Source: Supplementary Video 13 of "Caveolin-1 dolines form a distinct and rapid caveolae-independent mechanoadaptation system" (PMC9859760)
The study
The authors ask how caveolin-1 (Cav1), a core protein of the small plasma membrane pits called caveolae, behaves in cells with and without PTRF (cavin-1), the partner protein needed to build caveolae, and how the membrane copes with changes in tension.

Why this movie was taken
To study the role of cholesterol in Cav1 clusters. A mouse embryonic fibroblast lacking PTRF (PTRF knockout) was electroporated with Cav1-GFP plus an empty vector, so it has Cav1-GFP but no PTRF. It was treated with 10 mM methyl-β-cyclodextrin, which removes cholesterol, for 20 min. A companion movie shows cells given PTRF as well. Single panel; green is Cav1-GFP, imaged by TIRF microscopy (488 nm excitation, 100× objective), which lights only about the lowest 110 nm next to the coverslip. The methods give 840 ms per frame for TIRF movies; no clock or scale bar is visible, and it is not stated whether the film starts before or after drug addition.

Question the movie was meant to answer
What happens, if anything, to the Cav1-GFP spots over time under cholesterol removal in a cell without PTRF?

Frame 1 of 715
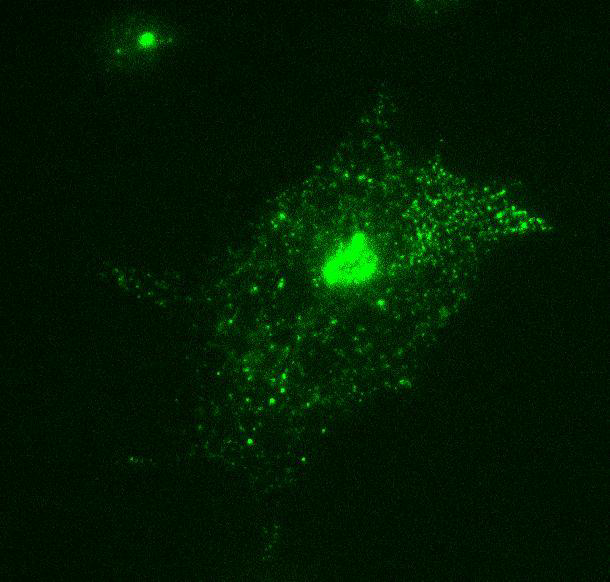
This fibroblast can make Cav1 clusters but not complete caveolae. From other work, Cav1 assembles into roughly 11-subunit discs that associate with cholesterol and travel through the Golgi to the plasma membrane, where PTRF normally coats many of them into a stable, cup-shaped pit. Without PTRF, Cav1 remains in smaller scaffolds, flat or shallowly curved, that diffuse and internalise more readily. Methyl-β-cyclodextrin pulls cholesterol from the outer leaflet, so the experiment asks whether cholesterol alone holds these PTRF-free clusters together. If it does, spots should disperse into a diffuse membrane signal; if protein contacts suffice, they should persist.

At this moment Cav1-GFP is still clustered: hundreds of discrete spots of varied brightness lie along the basal membrane, so PTRF is not needed for Cav1 to gather into puncta. They are densest in one tapering protrusion and sparser under the cell body, over a faint haze that may include dispersed Cav1. Some brighter, larger spots are probably endosomes or carriers just above the membrane, which a still frame cannot distinguish from surface clusters. The intense central mass is probably Cav1 in the Golgi or perinuclear endosomes, bright enough to show despite the shallow illumination. Whether cholesterol loss has already begun is unknown.

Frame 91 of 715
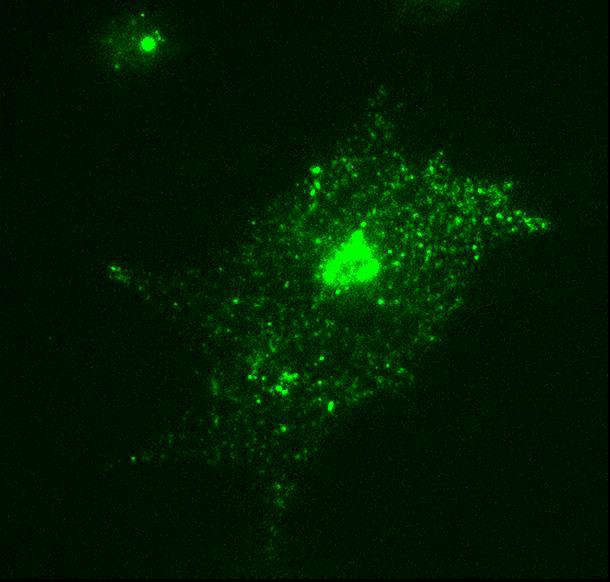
Cav1 stays clustered and the clusters are moving, so any cholesterol loss so far has not dissolved them. Over these 90 frames, roughly 75 s at the stated rate, puncta remain throughout the basal membrane. The haze that seems to replace them midway clears as spots sharpen again, which fits a focus shift better than dispersal.

The clusters have redistributed: the dense patch at the base of the tapering protrusion has loosened, with spots now more evenly spread toward the cell body. Lateral diffusion or exchange with vesicles could do this, since no PTRF coat holds Cav1 in place. Larger bright bodies have come and gone, and several now sit together under the cell body and near one edge, probably endosomes or carriers, while one beside the perinuclear mass has stayed put. That mass briefly extended a thin, straight tubule, gone by the next sampled frame, probably Golgi or endosomal membrane drawn along a microtubule. The cell remains spread.

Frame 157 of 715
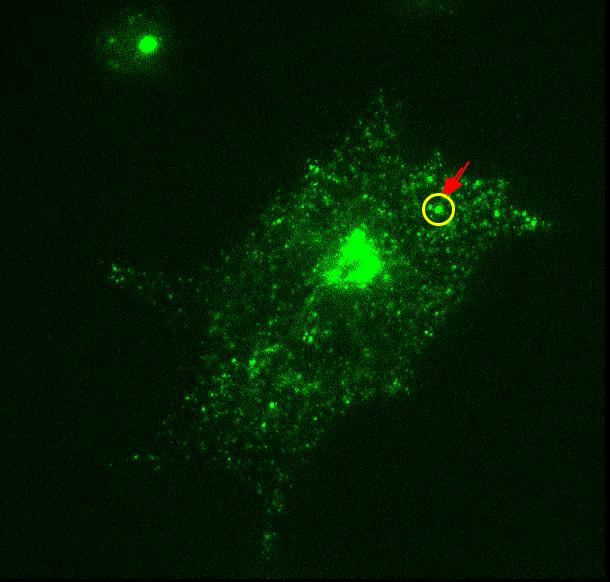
Without PTRF, Cav1 still gathers into long-lived clusters with no general dispersal, but larger bodies at the upper cell edge already open up. A compact spot there becomes about twice as bright over the first few seconds, by about 5 s has opened into a patch of separate puncta, and together with a second body just beneath it thins into scattered puncta by about 20 s. A carrier fusing and releasing scaffolds into the membrane, or a Cav1-lined surface pit opening, could do this.

Near the base of the tapering protrusion, a bright Cav1 spot appears abruptly about 20 s in and keeps almost the same position for the remaining 35 s, its brightness fluctuating without a lasting loss. The authors now circle it, presumably to follow its fate. Sudden arrival followed by stillness fits a tethered endosome or docked carrier better than scaffolds slowly coalescing.

The bright bodies under the far side of the cell body reshape, one elongating and then rounding up, and by the end most have dimmed or left, as expected for endosomes moving through the thin illuminated layer. Faint streaks and strings of puncta recur between there and the perinuclear mass, supporting microtubule-based traffic.

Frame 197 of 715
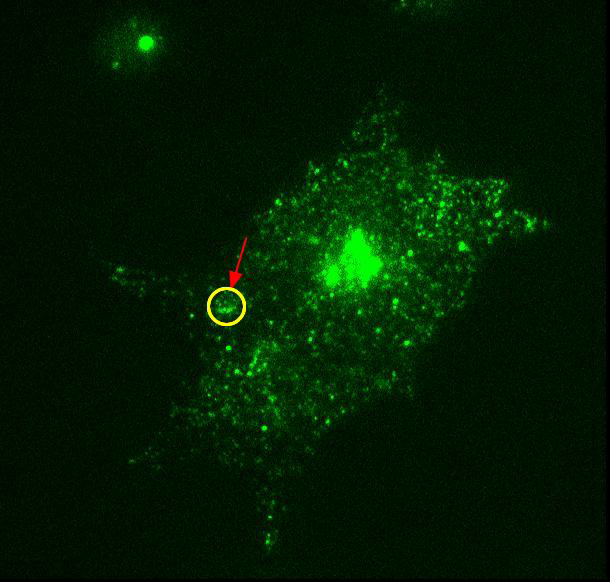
A large Cav1 assembly comes apart into many small clusters here, and the clusters survive. The circled spot near the base of the dense protrusion stays compact for about 5 s, then within 2 s becomes a broad patch of separate puncta while its total signal rises by roughly 70% (approximate, because its centre is clipped). The signal holds for about 10 s and then thins as the puncta spread into a field reaching toward the protrusion. A second bright body arrives at the opposite cell edge in the first couple of seconds, waits about 20 s as one or two compact spots, then also opens, about doubling its signal, and ends as a dim row of puncta around a compact remnant.

A flat surface aggregate merely falling apart should not gain signal, so the rise suggests Cav1 moving closer to the coverslip. A Cav1-loaded carrier or endosome fusing with the plasma membrane and delivering scaffolds that diffuse away would do this; so would a deep Cav1-lined pit flattening as cholesterol is lost. Nothing here separates the two. Either way, the products are puncta rather than haze, so Cav1's own contacts probably hold the small scaffolds together.

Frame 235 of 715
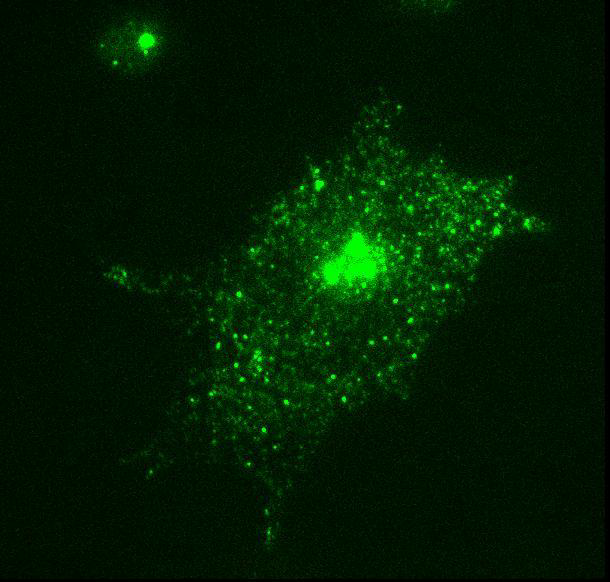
The second large Cav1 body, at the edge opposite the dense tapering protrusion, finishes breaking up, and its Cav1 joins the surrounding population of small clusters. The circled row of fragments shrinks to two or three puncta within about 5 s and one or two dim ones by about 11 s. Soon after, it cannot be told from its neighbours. Diffusion of PTRF-free scaffolds would explain this, although some could have been internalised. Puncta persist across the basal membrane, so this is local dispersal of an assembly, not general dissolution of Cav1 clusters.

New large bodies still appear. A bright double spot arises near the upper cell edge within the last 5 s or so, too fast for gradual surface growth and so probably an arriving carrier or endosome. Deeper in from the circle, a hazy, streaked patch briefly shows a short curved string, then resolves into separate puncta. Fine streaks radiating from the perinuclear mass early on fit continuing microtubule-based traffic.

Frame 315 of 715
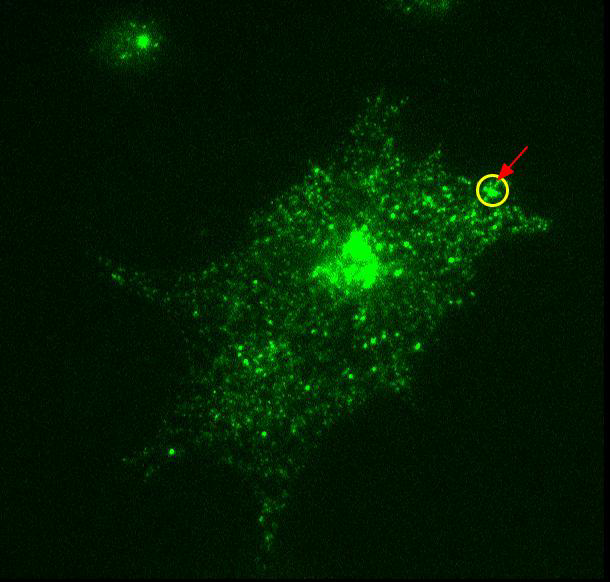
Large Cav1 bodies keep arriving, waiting and opening into small clusters at the cell edge. Near the upper edge the first bright spots move on within a few seconds, a compact spot settles there at about 7 s, and some 6 s later its signal about doubles within 2 s as it broadens. By about 22 s it is a loose patch of puncta; the authors circle this event. Cav1 brightens again beside the same site at about 34 s, as an irregular, elongated patch that thins over the next 15 s or so. This could be a second carrier arriving or fragments regrouping.

A new bright body settles near the base of the dense protrusion about 39 s into the interval. It holds its place for the remaining 28 s as a compact core among separate puncta, slightly brighter by the time it is circled at the end, so it has not yet opened.

Waiting, brightening and then spreading outward fits a docked carrier fusing and releasing scaffolds that diffuse, or a deep surface pit flattening. Elsewhere Cav1 puncta persist, so the small scaffolds still outlast the larger assemblies.

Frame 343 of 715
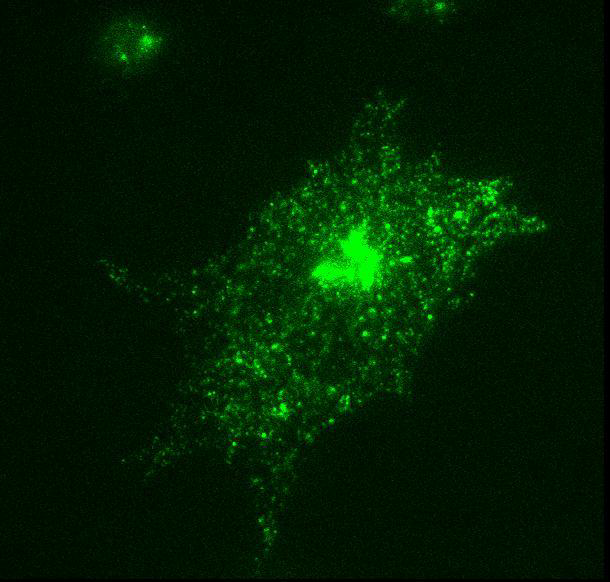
Cav1 again passes from a compact body into small clusters, this time with a clear wait beforehand. Deeper in from the base of the dense protrusion, near the adjoining cell edge, one bright spot holds its place for about 12 s, then at about 15 s opens within 2 s into a patch ringed by satellite puncta, its total signal about doubling. By about 22 s only scattered, dimmer puncta remain. A stationary phase followed by abrupt local spreading fits a tethered carrier fusing and releasing Cav1 scaffolds into the membrane. A flat aggregate loosening should not gain signal, but a deep surface pit flattening could.

The circled assembly behaves more slowly and gains little signal: it tightens briefly, loosens over the next 10–15 s and ends as a patch of separate puncta that has lost its compact core but not yet mixed fully with its surroundings.

Farther inside the cell, a linear string of spots and later a curved, ring-like array appear transiently, probably trafficking membrane. Small Cav1 clusters persist throughout.

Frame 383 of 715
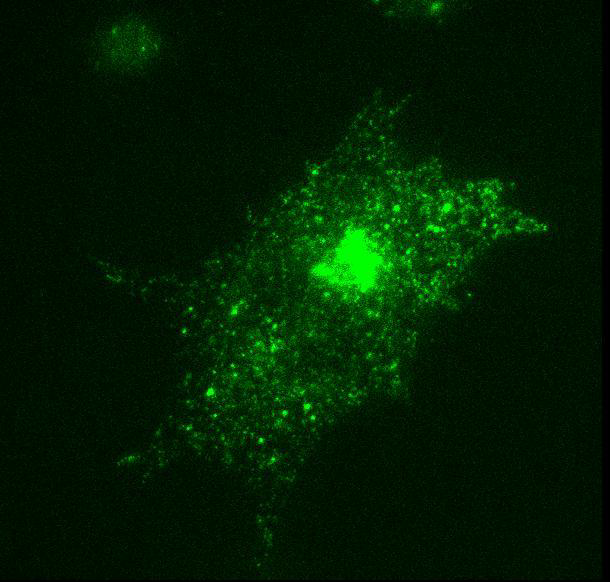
Cav1 bodies are still breaking into small clusters, though on quite different schedules. Beside the cell edge below the dense protrusion, a compact Cav1 spot appears about 10 s in, stays nearly in place for about 20 s, then within 2–4 s brightens and opens into a broad patch of fine puncta. That repeats the wait-then-spread sequence and again fits a docked carrier fusing and releasing PTRF-free scaffolds, though a surface pit opening is not excluded.

A bright body under the far side of the cell body behaves differently: it holds its site for about 15 s, swells and brightens at about 20 s with fine puncta around it, yet keeps a compact core that ends as two or three dimmer spots. Partial release or division of endosomal membrane could explain this. Near the base of the protrusion, another Cav1 body stays compact for about 20 s, so large assemblies do not all collapse together, as simple cholesterol-driven dissolution might predict. Small puncta persist throughout.

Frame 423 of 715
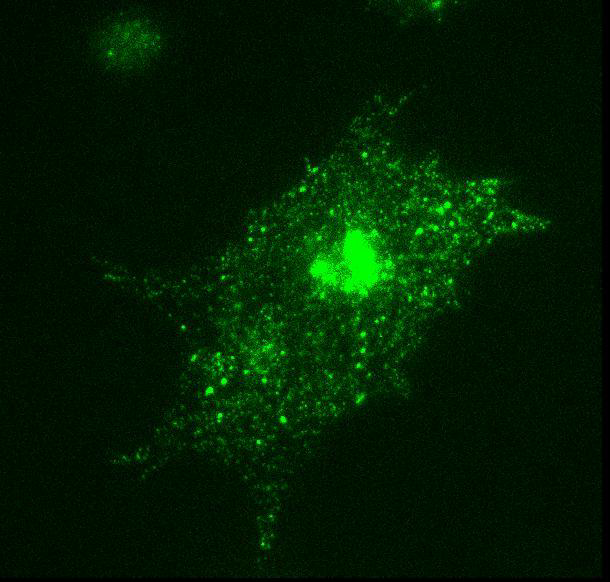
Cav1 is still gathering into larger bodies as well as leaving them, so the traffic is not simply one-way disassembly. Under the far side of the cell body, loosely grouped spots give way within about 11 s to a brighter, compact focus, then to a tight group of several bright spots about 6 s later. By the end only a dim, hazy patch with fine puncta remains. Endosomes clustering and then separating, or carriers delivering Cav1 to the membrane, could do this; rearrangement within a surface aggregate is also possible.

Other bodies hold on: one near the adjoining cell edge keeps its place for the full 34 s or so, while the one near the base of the dense protrusion finally loosens into two or three adjacent spots. Late on, several spots line up between the perinuclear mass and the nearby cell edge, probably carriers along a microtubule. The mass's side lobe becomes rounder and more distinct, suggesting Golgi or endosomal remodelling. Small clusters persist throughout, with no general dispersal.

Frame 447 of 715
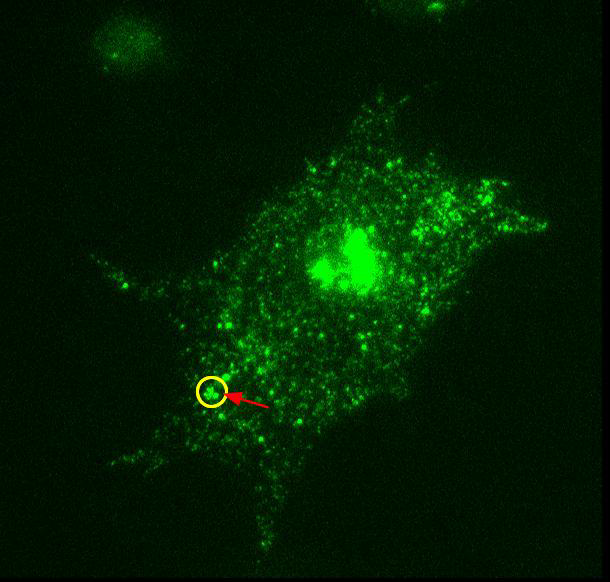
Two long-held Cav1 bodies give way to small clusters within seconds of each other, both after a wait. The one near the cell edge farthest from the dense protrusion, now circled, stays compact for about 10 s. At about 12 s its signal doubles within 2 s while it is still compact, then it becomes an irregular cluster and finally a knot of separate puncta by about 20 s. Gaining signal before spreading favours a docked carrier or endosome fusing and releasing PTRF-free scaffolds over a flat aggregate simply loosening, though a deep Cav1-lined pit flattening could also brighten.

The body that had kept its place at the adjoining cell edge holds until about 13 s, opens into several spots by about 17 s and is mostly thinned out at the end. At the base of the dense protrusion, the bright spots give way to short streaks and then a patch of finer puncta, probably more Cav1 redistributing along the membrane. Small clusters persist across the cell, so the scaffolds still outlast the larger assemblies.

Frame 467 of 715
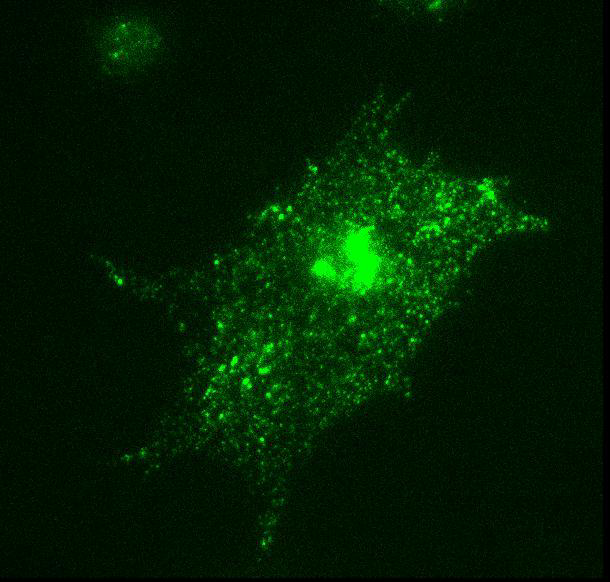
The circled Cav1 assembly completes its breakup while new large bodies form nearby, so Cav1 is still cycling between large and small forms. The knot contracts to a few puncta within about 3 s, stays as a dim, loose group until about 10 s and then merges with the surrounding puncta, as expected if released PTRF-free scaffolds diffuse away; internalisation of some is possible. A bright spot at the cell edge below the dense protrusion follows a faster course, holding for about 6 s, brightening and loosening by 8 s and lost among fine puncta by 11 s.

From about 11 s, larger, partly elongated bodies appear just inside the former circled site, after a faint linear streak pointing toward the perinuclear mass. These are probably endosomes or carriers arriving along microtubules, though regrouping of surface clusters is possible. A short row of bright spots also builds at the upper cell edge. The perinuclear mass's side lobe shrinks and separates further, consistent with Golgi or endosomal remodelling. Small clusters persist throughout.

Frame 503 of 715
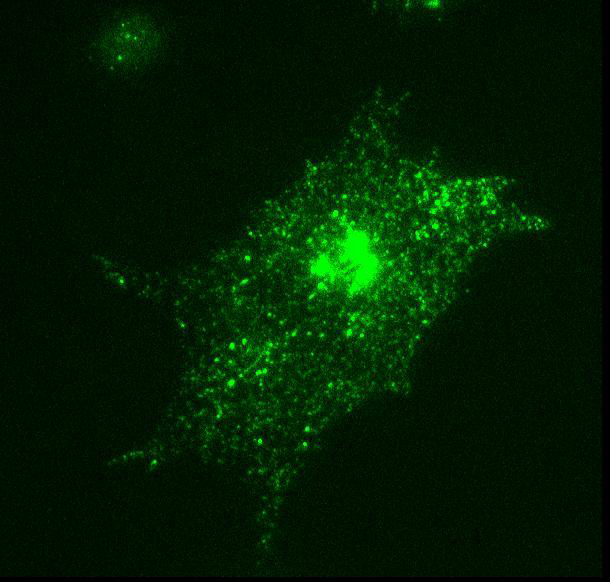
Cav1 released from another set of large bodies spreads into small clusters, while more Cav1-bearing membrane gathers around the perinuclear mass. The row of bright spots at the upper cell edge is down to one or two compact spots by about 5 s, becomes an irregular patch by 10 s, and has thinned into fine puncta by about 20 s. The bright patch at the corner of the dense protrusion also loosens into separate spots. Both fit carrier fusion followed by diffusion of PTRF-free scaffolds, or loosening of surface aggregates.

The mass's side lobe broadens and touches the main body again by about 10 s, so its earlier separation was reversible. From about 15 s, spots line up beneath the mass, form a tight bright group by 20 s, then separate; these are probably carriers or endosomes moving to or from it. Under the far side of the cell body, large bodies give way to a curved array, then short streaks, suggesting membrane along microtubules. Small clusters persist throughout.

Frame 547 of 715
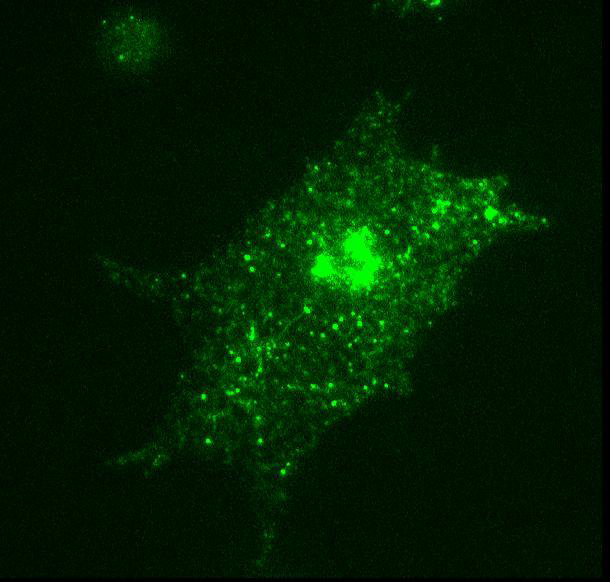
Cav1 shifts toward larger bodies over these 37 s or so, with a new one building at the neck of the dense protrusion. A compact spot is there by about 18 s, holds its place, then becomes clearly larger and brighter by the end as the surrounding field of puncta thins. Successive carriers or endosomes gathering at one site would explain this, as would coalescing surface scaffolds. Brightening preceded spreading at earlier sites, but this body has not spread.

Under the cell body, round, well-separated spots replace much of the fine punctate pattern from about 18 s, probably endosomes or carriers. Detectable puncta fall by about a fifth while the overall Cav1 signal stays level. This may be a focus shift favouring slightly deeper membrane, although the neighbouring cell's spots do not clearly blur, so some dispersal of fine clusters cannot be excluded.

By the end, a thin line runs outward from a spot below the perinuclear mass, near an upright streak and a row of spots by the cell edge, supporting tubules or carriers along microtubules.

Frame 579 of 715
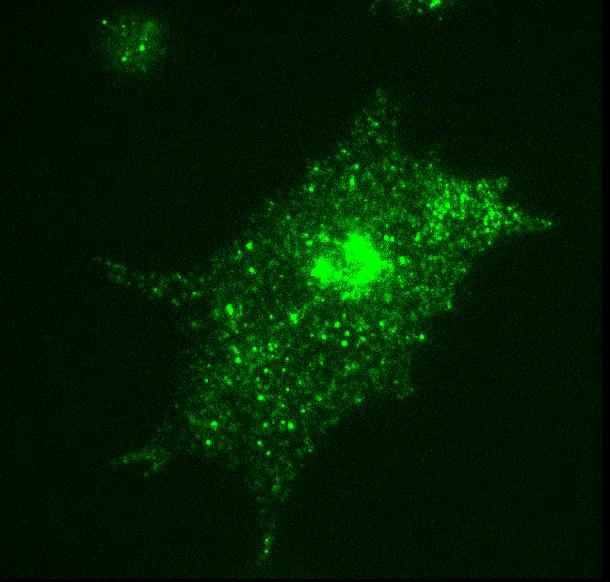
The large Cav1 body at the neck of the dense protrusion now spreads into small clusters, completing the brighten-then-spread sequence. It goes on brightening and broadening until about 7 s, its signal up by about a third, then fades within a growing patch, and by about 23 s has given way to a dense field of fine puncta around a small core. Carrier or endosome fusion followed by diffusion of PTRF-free scaffolds fits, as does a deep surface pit flattening. Fine puncta across the cell blur into haze until, at about 18 s, only about half are distinguishable, then nearly all return within about 3 s. Recovery that fast is a focus change, not scaffold dissolution and reassembly, and it makes the exact moment of spreading uncertain.

Not every Cav1 body spreads: below the perinuclear mass, round spots draw into a tight group by about 9 s, then move apart while staying compact, more like endosomes clustering and separating. A row of spots near the adjoining cell edge appears by 13–18 s and is gone soon after, probably microtubule traffic. The perinuclear mass's side lobe rejoins the main body through a bridge, again suggesting reversible remodelling.

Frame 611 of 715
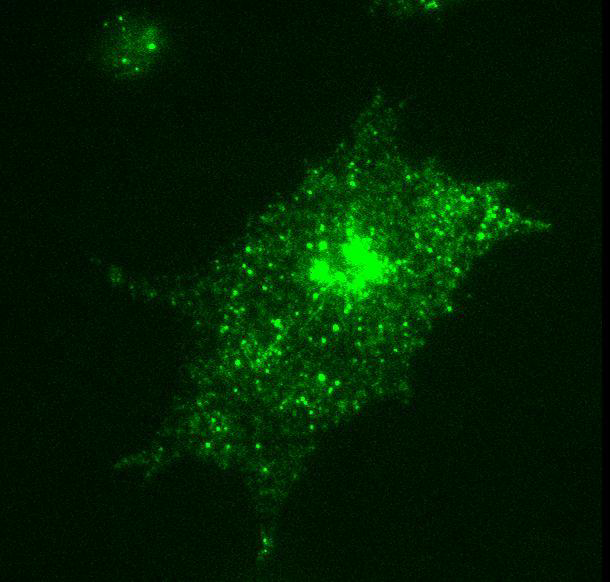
Cav1-bearing membrane repeatedly uses one straight path between the perinuclear mass and the cell edge away from the dense protrusion, strengthening the case for microtubule traffic. A spot on a faint line gives way to a beaded string by about 9 s and a short, thick streak by 18 s. By 23 s a continuous thin tubule runs along the same line to the mass, and it is largely gone about 4 s later. Golgi or endosomal membrane pulled along a microtubule, then retracting or breaking up, would explain this; direction of transport is unclear.

A looser group of puncta lies around the tubule's former outer end afterwards. It may include Cav1 delivered there, but puncta were present earlier, so release is only a guess.

The field at the neck of the dense protrusion thins gradually, consistent with continued diffusion of PTRF-free scaffolds. Compact round spots also become prominent beside the mass from about 18 s, probably endosomes. Small clusters persist, again without general dispersal.

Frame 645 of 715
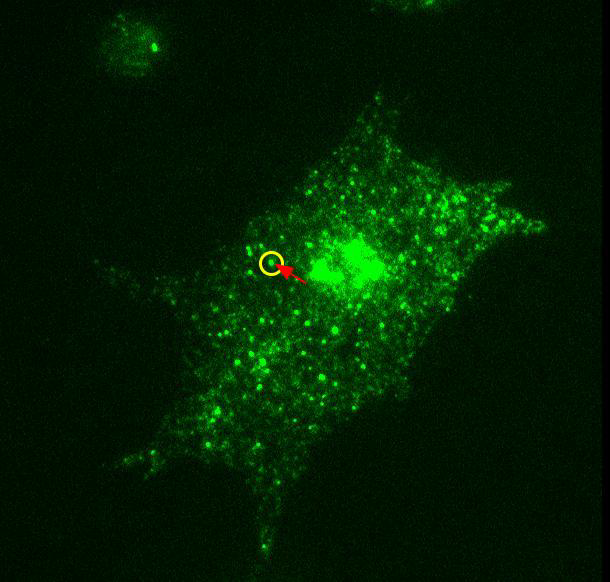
Individual Cav1 bodies remain intact for tens of seconds in this PTRF-free cell while membrane keeps moving around them. Two round, bright spots below the perinuclear mass keep almost the same positions for the whole interval, about 29 s, without spreading; they are probably tethered endosomes or docked carriers. A smaller compact spot between the mass and the nearby cell edge, circled from about 23 s, is still intact about 5 s later, so its fate is open.

The path away from the mass fills again: a thin line ending near a compact spot appears by about 19 s, is a short streak by 23 s and has gone by the end. Faint lines also appear briefly on the other side of the mass, supporting microtubule-based traffic in more than one direction. A bright body under the cell body appears by about 19 s and loses its compact form within 5 s, by separating, fusing or leaving the illuminated layer. Fine clusters persist throughout, so general dissolution is still not evident.

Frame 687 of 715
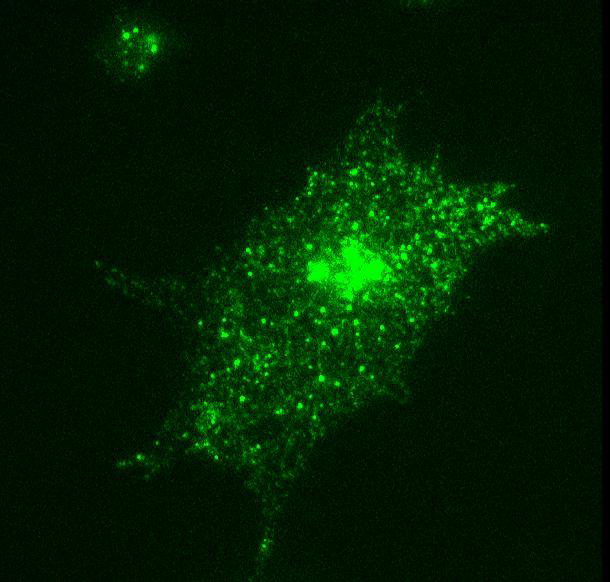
The small Cav1 body circled beside the perinuclear mass now opens and spreads. It grows and brightens within the first few seconds, breaks out at about 8 s into a patch of faint puncta wider than the original spot, and by about 18 s the patch has thinned into its surroundings. Brightening and then spreading again fits a docked carrier fusing and letting its PTRF-free scaffolds diffuse away, though a surface pit flattening is possible; simple departure from the coverslip would not leave a widening patch.

A larger body near the base of the lower, trailing extension does the same at about 32 s: it flares within 2 s and is an irregular field of puncta at the end.

The two round bodies below the mass persist in place, now for over 60 s in total, so large assemblies still do not share one fate. A line from the mass toward the far side of the cell body is visible between about 6 and 18 s, extending the evidence for microtubule-based traffic. Small Cav1 clusters persist, if anything in greater number, so general dissolution is still not evident.

